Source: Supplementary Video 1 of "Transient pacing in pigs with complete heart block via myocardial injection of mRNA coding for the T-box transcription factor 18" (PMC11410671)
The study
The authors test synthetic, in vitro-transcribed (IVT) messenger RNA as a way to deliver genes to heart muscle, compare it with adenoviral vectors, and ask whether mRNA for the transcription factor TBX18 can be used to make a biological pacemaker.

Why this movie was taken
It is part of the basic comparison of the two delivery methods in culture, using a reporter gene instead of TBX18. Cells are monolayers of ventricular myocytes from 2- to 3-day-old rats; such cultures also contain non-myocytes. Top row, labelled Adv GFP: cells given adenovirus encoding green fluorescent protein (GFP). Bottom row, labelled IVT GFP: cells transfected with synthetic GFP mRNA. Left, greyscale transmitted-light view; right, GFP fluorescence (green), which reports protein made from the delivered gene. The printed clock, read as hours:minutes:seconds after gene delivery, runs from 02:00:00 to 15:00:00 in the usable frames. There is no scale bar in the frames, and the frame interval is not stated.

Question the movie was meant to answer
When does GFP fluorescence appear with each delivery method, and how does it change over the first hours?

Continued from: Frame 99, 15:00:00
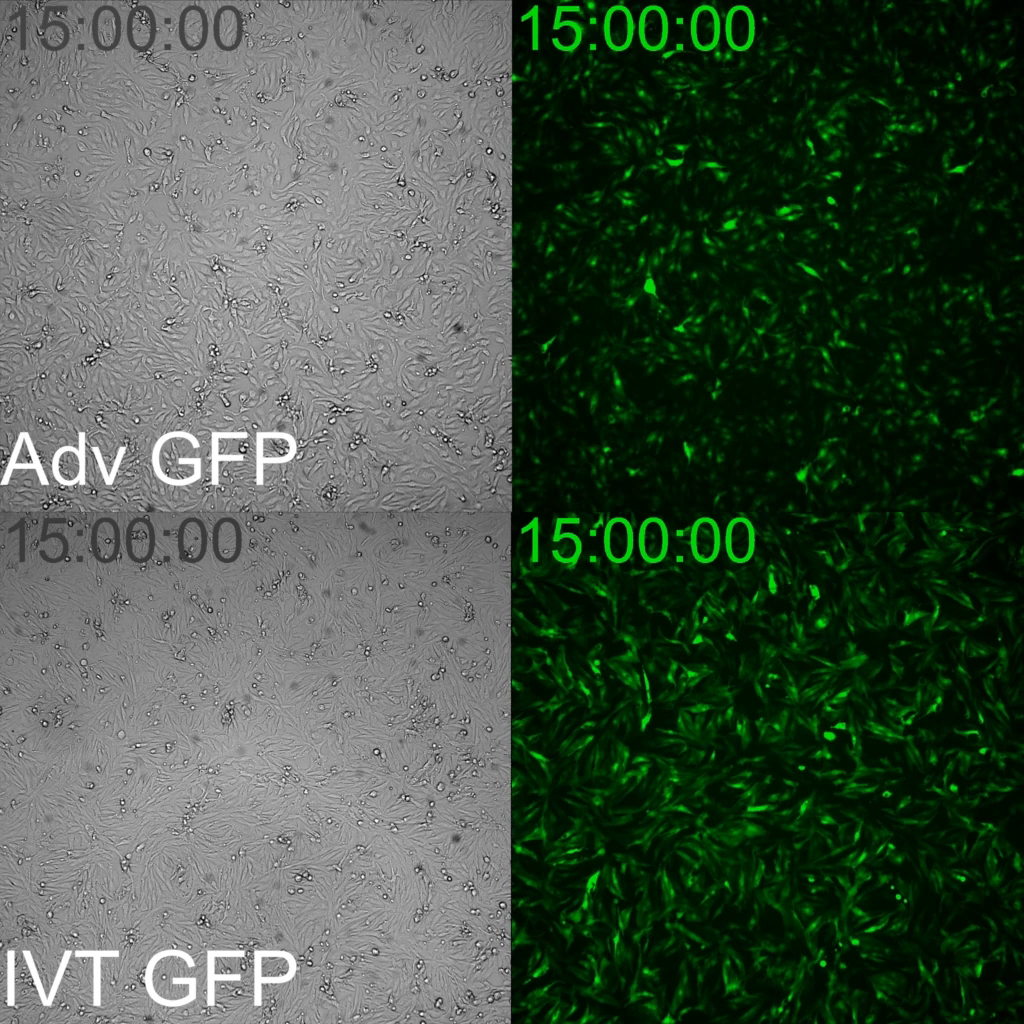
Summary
Both cultures of neonatal rat heart cells made GFP, by routes of different length. Delivered mRNA needs only to reach the cytoplasm to be translated; adenoviral DNA must first reach the nucleus and be transcribed. Of the cells that could be followed, a small minority of the mRNA-treated ones glowed at 2 h, more than half at 3 h and nearly all by 4 h. The mRNA signal then gained roughly half as much each hour as the hour before and was flat from about 9 h, probably because a non-renewed message was decaying or being translated less while GFP persisted. The virus-treated sheet showed at most a trace in one cell at 4 h, a handful of cells at 5 h, several dozen at 6 h, about half by 8 h and most by 10 h. Its GFP was still climbing at 15 h, as expected if nuclear genomes keep supplying transcripts. Some bright cells reshaped or crawled under both treatments, and a few mRNA-treated cells broke into rounded bodies from 12–13 h, but both sheets stayed attached. mRNA levels, transcription and beating were not measured.

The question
GFP appears first with mRNA: by 2 h in a few cells and broadly by 3–4 h, against 4–6 h for the first adenoviral cells. At comparable numbers of positive cells adenovirus trails by about four to five hours. The mRNA signal rises quickly across nearly all cells, then flattens at 8–9 h; the adenoviral signal recruits cells gradually, then brightens them, and at 15 h reaches about three-fifths of the mRNA level as displayed. The movie, sampled hourly, answers the timing to within about an hour, shown by the 2, 4, 5, 6, 10 and 15 h frames. It answers the amounts only partly: doses may not be equivalent and display settings are unknown. A few of the brightest cells may be saturated, but typical mRNA-treated cells plateau well below the display limit, so clipping does not make the plateau. mRNA onset could precede 2 h, and later decline or the adenoviral maximum lies beyond the movie.

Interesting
1. Many virus-treated cells show GFP as compact spots at 10–15 h, whereas mRNA-treated cells glow along their spindle shapes. At similar brightness the adenoviral spots are still smaller and somewhat rounder, so dimness alone does not explain it; GFP concentrated in the thick nuclear region, or methods favouring different cell types, could. The contrast is moderate, its cause uncertain. Nuclear, troponin and vimentin staining, compared at matched GFP levels, would test this.

2. In the lower mRNA-treated sheet, one bright spindle becomes a row of round GFP-filled bodies between 12 and 13 h, and a neighbour rounds and fragments between 13 and 14 h. The bodies are refractile in transmitted light. Break-up of attached cells is clear, and apoptosis is the likeliest reading; whether delivery, strong expression or ordinary culture loss causes it is unknown. Death dyes, caspase reporters and untreated and mock-transfected controls would help.

3. The brightest cells repeatedly change shape. The long mRNA-treated cell extends one end from 6 to 14 h and then withdraws its rear, a net displacement resembling crawling, while the virus-treated rod becomes a wedge by 12 h. They may be fibroblasts or other non-myocytes that express strongly. The movement is clear, identity a guess. Tracking cells, then staining them for lineage markers, would test it.

